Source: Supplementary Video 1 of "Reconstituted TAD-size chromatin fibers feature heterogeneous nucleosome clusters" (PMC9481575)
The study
The authors assemble chromatin from purified DNA and recombinant human histone octamers by salt dialysis, and examine its compaction and mechanics with fluorescence, electron and atomic force microscopy and magnetic tweezers.

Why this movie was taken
To image single fibers confined in nanofluidic channels, one of four movies comparing two histone loadings and two channel sizes. There are no cells. This one should be chromatin on lambda-phage DNA (about 48.5 kbp) at a histone octamer:DNA ratio of 0.5 (1.0 means one octamer per 197 bp) in a 60-nm channel (cross-section 50 x 70 nm). Grayscale signal is YOYO-1, a DNA dye, one dye per four base pairs. One strip is shown, with the channel running horizontally; the white areas and tick marks are blank plot canvas. Recorded at 2.5 frames/s; 150 frames, no printed clock. Camera pixel 0.16 µm; scale bar 2 µm.

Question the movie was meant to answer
How is DNA density distributed along a confined, partly histone-loaded fiber, and does this distribution change over time?

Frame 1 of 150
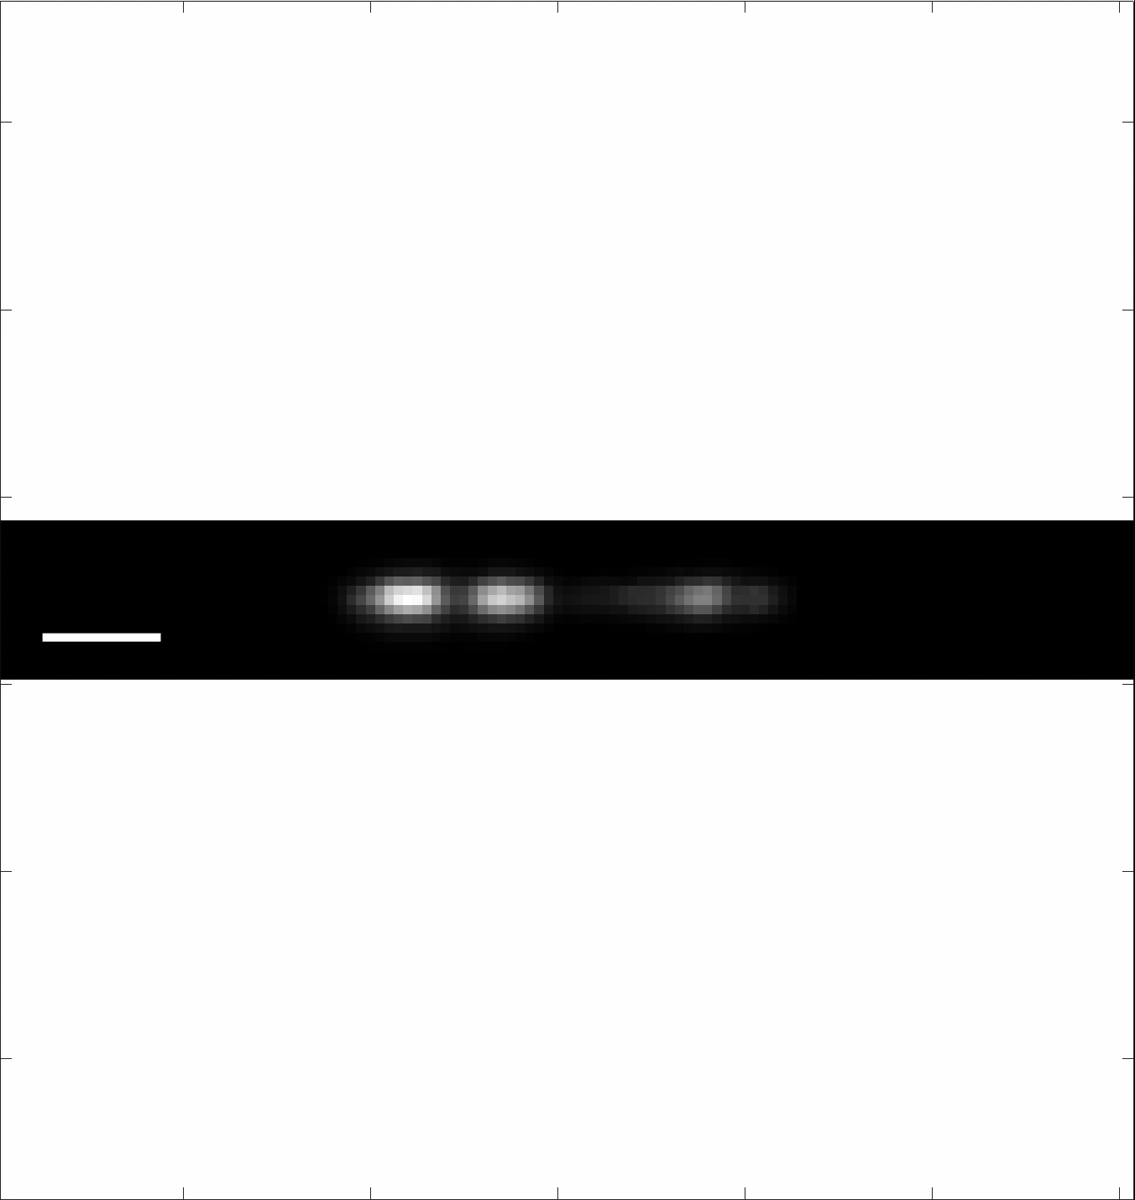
The specimen is a single chromatin fiber: lambda DNA wound around histone octamers as nucleosomes, each holding about 147 bp in roughly 1.7 turns. At this loading about 120 octamers would sit on the molecule if all bound, wrapping somewhat over a third of the DNA and leaving the rest bare. In a channel about as wide as bare DNA's persistence length (roughly 50 nm), naked DNA cannot coil freely and is stretched along the axis, while nucleosomes shorten the fiber and can attract one another. YOYO-1 reports how much DNA lies at each position, so the movie tests whether compaction is even along the fiber and whether it shifts with time.

The fiber starts out unevenly compacted. It spans about 7 µm including optical blur, less than half of lambda's undyed contour length of about 16.5 µm, which saturating YOYO is known to lengthen by about a third [PMC3799460]. Two DNA-dense foci lie about 1.5 µm apart near one end, a weaker one sits about 3.5 µm further along with a faint shoulder at that end, and a dim, extended stretch joins them. The foci are probably nucleosome-rich, clustered segments and the dim stretch sparsely loaded DNA, but histones are unlabelled; a backfolded loop or uneven dye binding could also raise the signal. One frame cannot show whether the foci are stable.

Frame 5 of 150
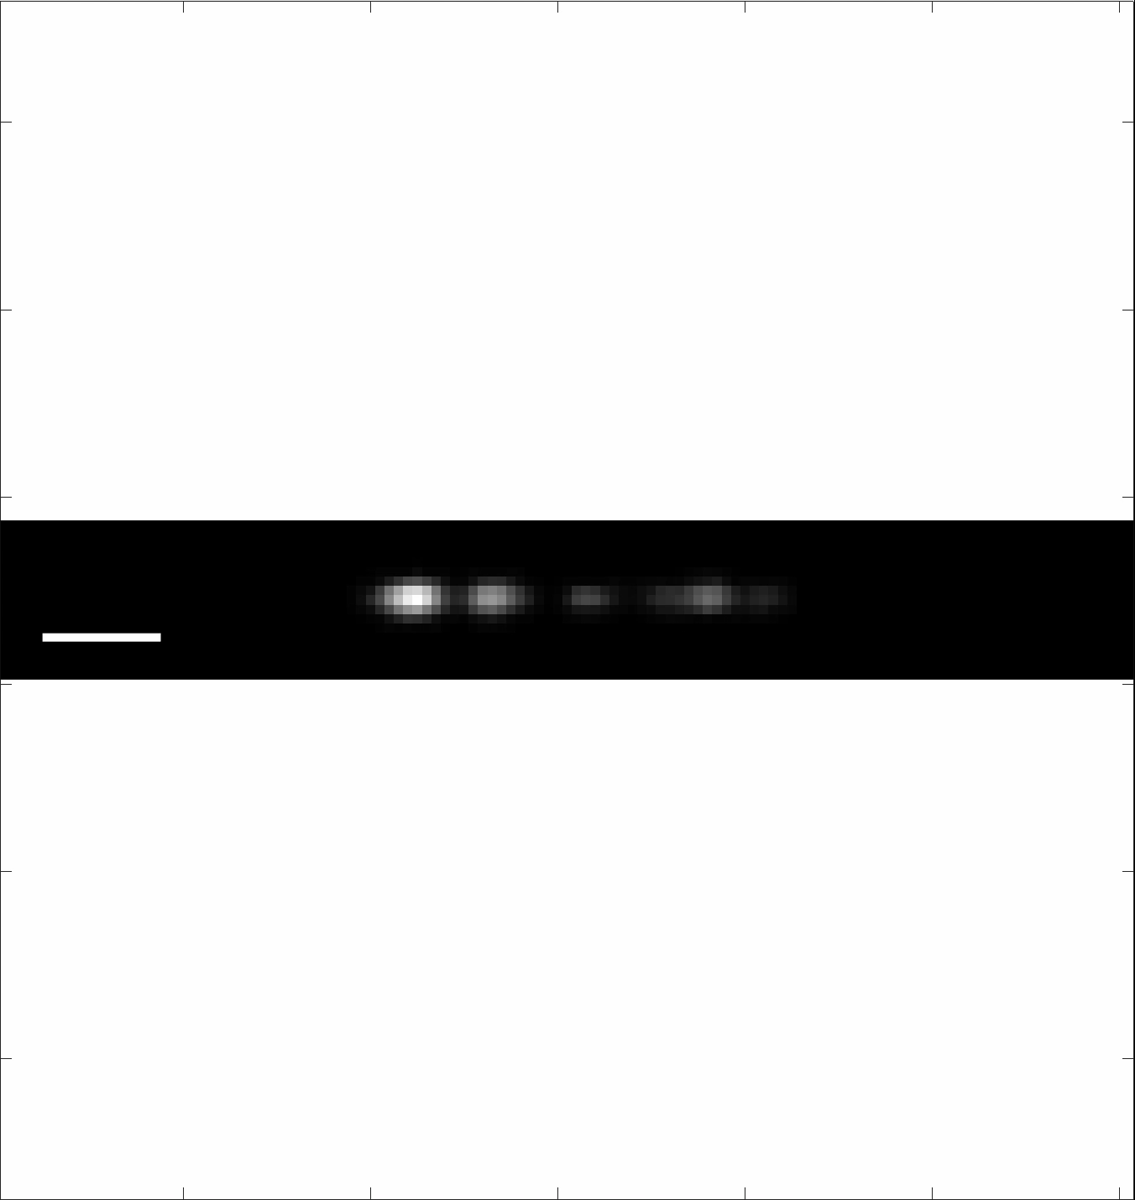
The fiber redistributes DNA along its length within about 1.6 s, while its main compact regions persist. The two dense foci draw together, from about 1.5 to 1.3 µm apart, mainly because the second loses DNA from its side facing the middle of the fiber. Meanwhile a weak, distinct focus gathers in the formerly dim stretch. It then stays in place, and its gap from the second focus opens, to about 1.6 µm between peaks, as that focus narrows and dims. The new focus may therefore be a small nucleosome cluster, or slack DNA, released by the second focus. Local gathering of DNA already in the dim stretch would look similar.

This speed suits thermal motion of flexible linker DNA between clusters, which can slide along the channel but not easily pass one another. New nucleosome assembly is an unlikely cause, since the fiber was reconstituted beforehand. The far focus and its shoulder remain, about 3.7 µm from the second. Fading outside the brightest focus could partly be dye bleaching, so it does not show histone loss.

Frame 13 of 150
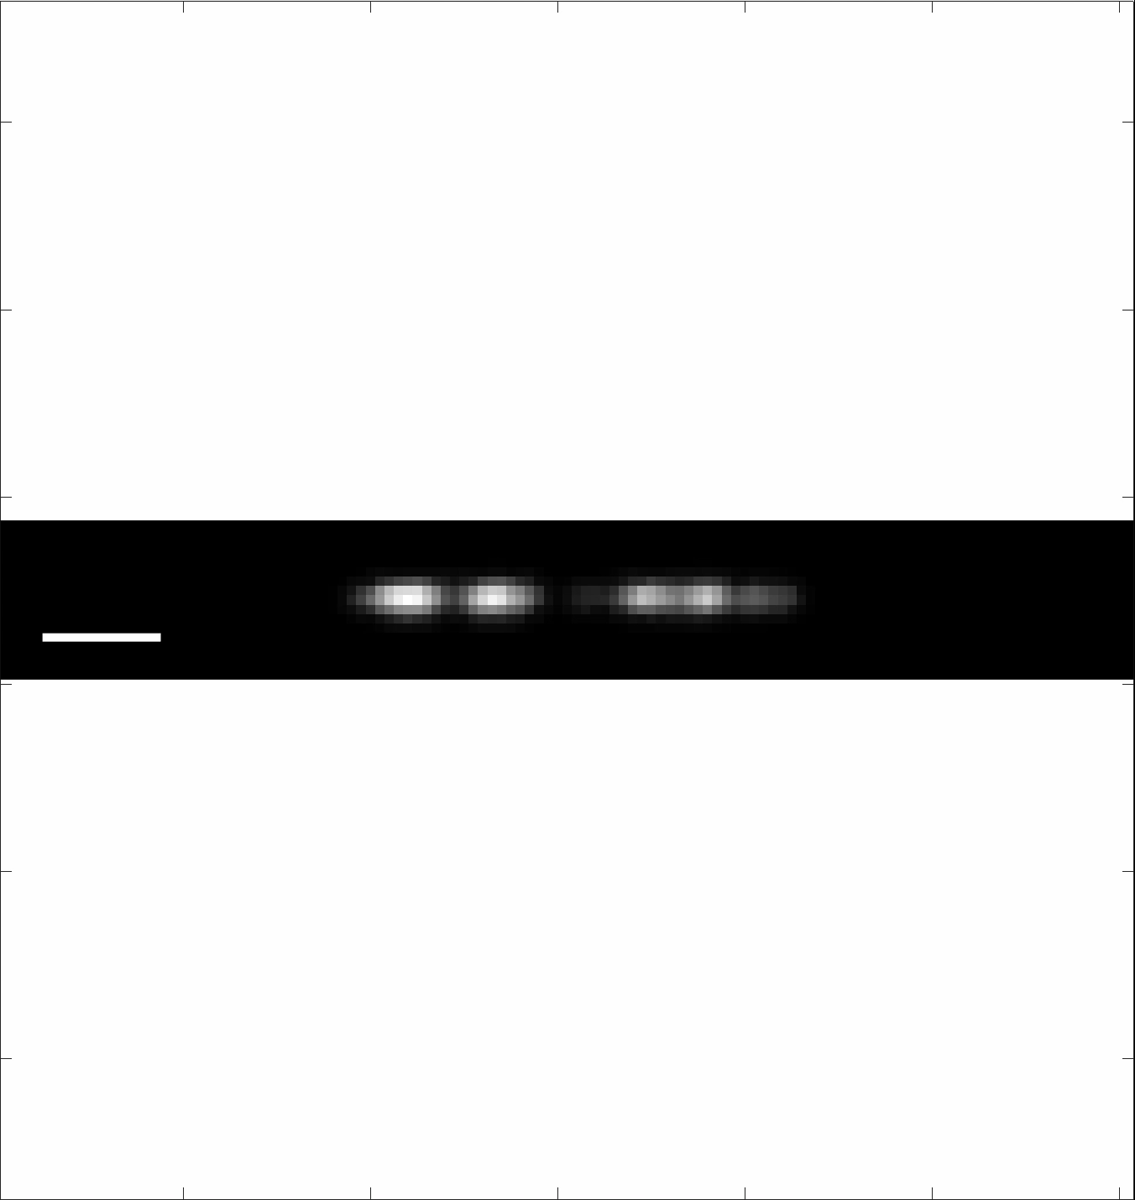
The fiber keeps its compact anchor points while the DNA between them shifts along the channel. The weak middle focus lies about 1.6 µm from the second dense focus, spreads into a diffuse stretch, then re-forms and strengthens about 1 µm from the far focus. The second and far foci stay about 3.6 µm apart, so the linker's contents rearranged without the fiber shortening; in the last 2 s its terminal end reaches out by about 0.4 µm. Such loosening and regathering over 3 s favours mobile slack or a weakly held nucleosome cluster over a rigid, fixed block; probably thermal motion drives it, with no sign of full merger with the far focus.

The first focus broadens slightly as the second rises nearly to its brightness, perhaps as DNA loosens from the first or passes across the short linker joining them. Each frame is scaled to its brightest point, so only relative DNA density is secure. Because the second focus recovers its relative signal, bleaching now looks a poor explanation for its earlier dimming.

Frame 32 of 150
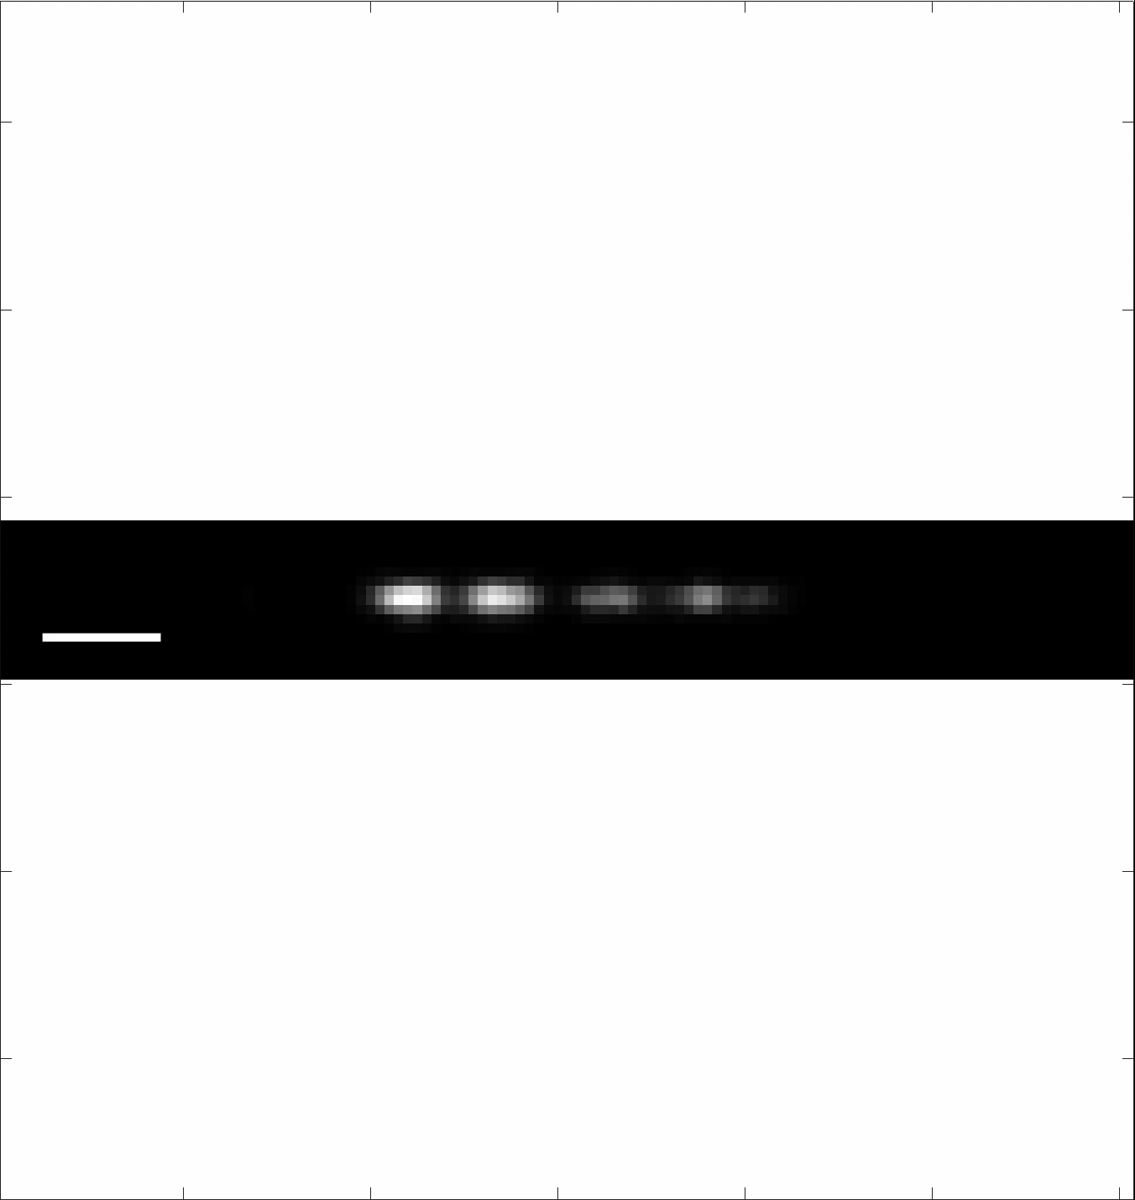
The fiber keeps a persistent order of compact domains while the DNA density in each fluctuates. Over 7.6 s the second focus repeatedly fades to a diffuse patch and regathers, several times matching or outshining the first before ending slightly dimmer than it. Its peak shifts between its two sides, so the pair's spacing varies from about 1.3 to 1.8 µm. The far focus also swings, twice becoming the densest point on the fiber for a single frame. The second focus's earlier rise therefore looks like one swing of a fluctuation, not a lasting transfer. Slack DNA may pass back and forth across the short linkers, or nucleosome contacts may loosen and re-form.

The middle DNA spreads out against the far focus for most of the interval, then regathers into a weak, separate focus about 1.5 µm from it. This return to mid-linker weakens the idea of a steady drift toward the far focus and supports reversible thermal motion. The far focus holds its place, while the terminal end reaches out for some 3 s and then draws back by about 0.5 µm, so there is no clear progressive compaction.

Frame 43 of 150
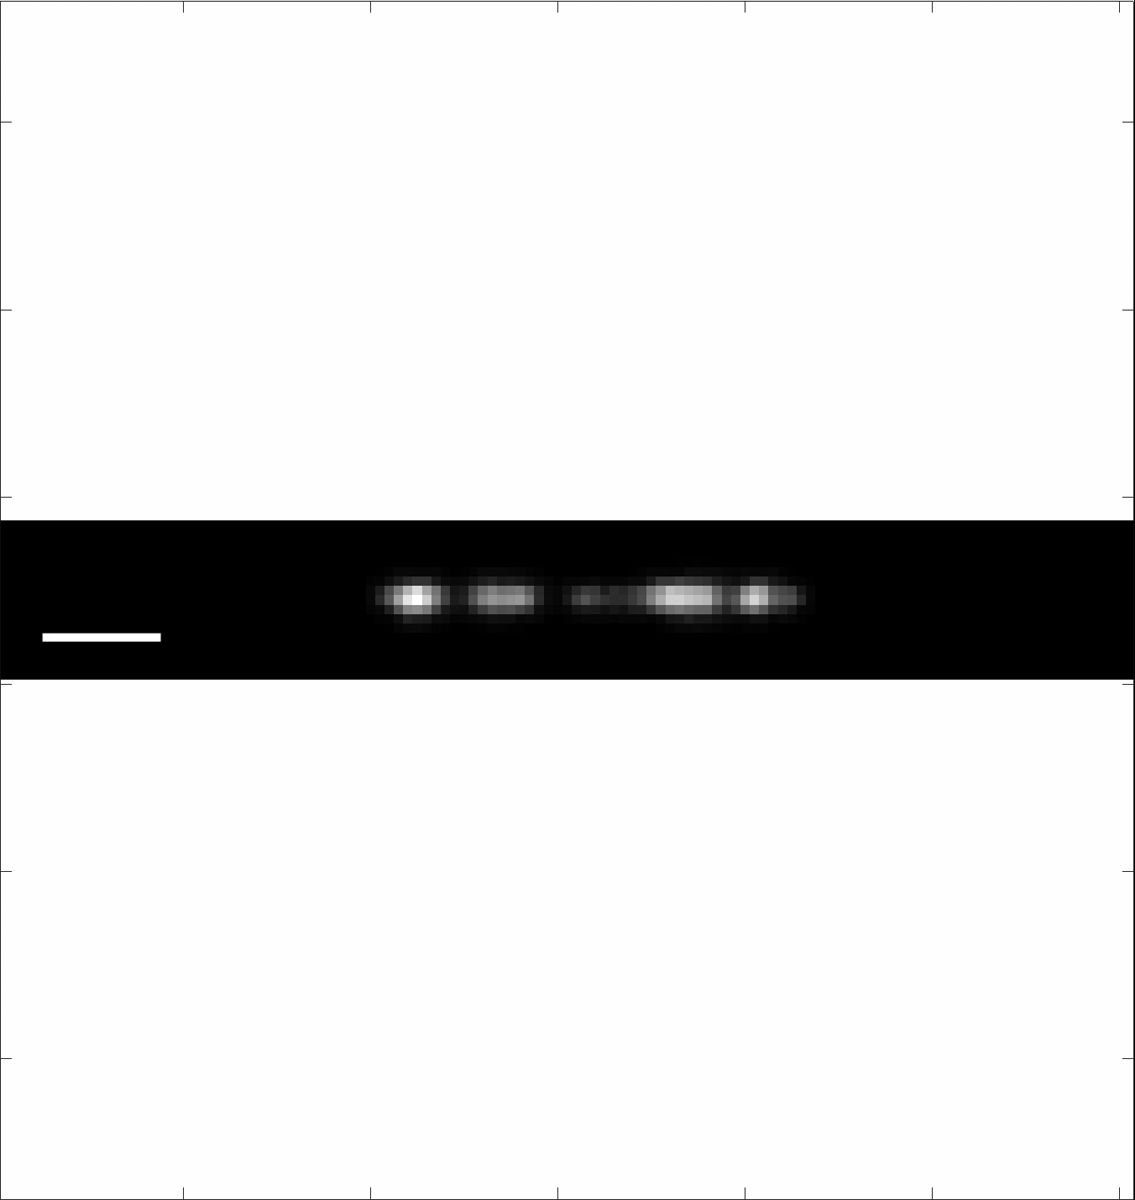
The fiber's far half remodels over 4.4 s while its overall span stays near 7 µm, so DNA is redistributed with no net compaction. The middle DNA first spreads until it runs into the far focus as one diffuse stretch. In the last second or two it gathers into a broad, dense domain about 3 µm beyond the second focus, leaving only thin DNA behind. The faint end shoulder stays in place but gains density, becoming a distinct terminal focus.

The simplest reading is that middle and far DNA pooled and some passed to the end, though the far cluster could instead have slid outward. Rescaling cannot explain it, because the balance within the far half itself changed. The far focus, earlier called an anchor, now looks looser: probably nucleosome clusters with weak contacts and mobile slack.

The two leading foci stay about 1.5 µm apart and again swap brightness order briefly, before the second dims. Whether the new domain lasts is not yet clear.

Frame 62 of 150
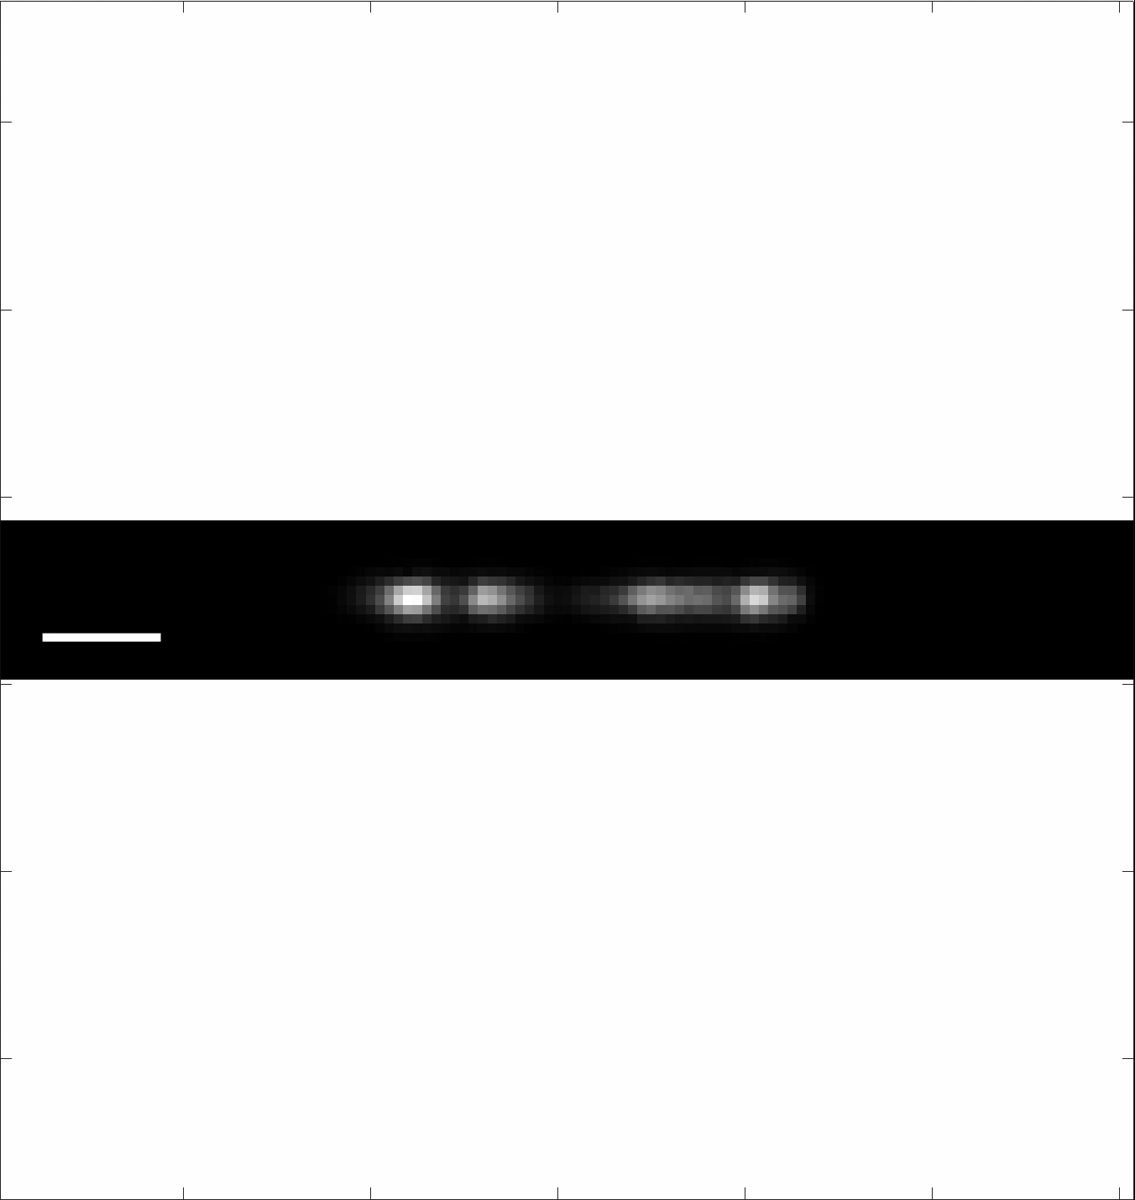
The broad, dense far domain does not last, so its formation was a transient gathering of DNA, not a lasting compaction step. Over 7.6 s it thins until the far half is dim, regathers about 1 µm from the terminal focus, then loosens into a diffuse stretch. DNA density there now peaks about 1.8 µm inward of the terminal focus. The terminal focus fades mid-interval and recovers to become, for one frame just before the end, the densest point on the fiber. A slight defocus may exaggerate the smearing, since DNA this confined cannot widen across the channel.

The weak middle focus persists about 1.5 µm beyond the second for most of the interval, then disappears, leaving that stretch thinly filled. Its DNA may have joined either neighbour or simply spread out.

The first and second foci swap brightness twice, ending about 1.3 µm apart. The first and terminal foci stay nearly 6 µm apart, so the fiber keeps its length. Probably a few clustered regions persist while weakly held nucleosomes and slack linker fluctuate between them.

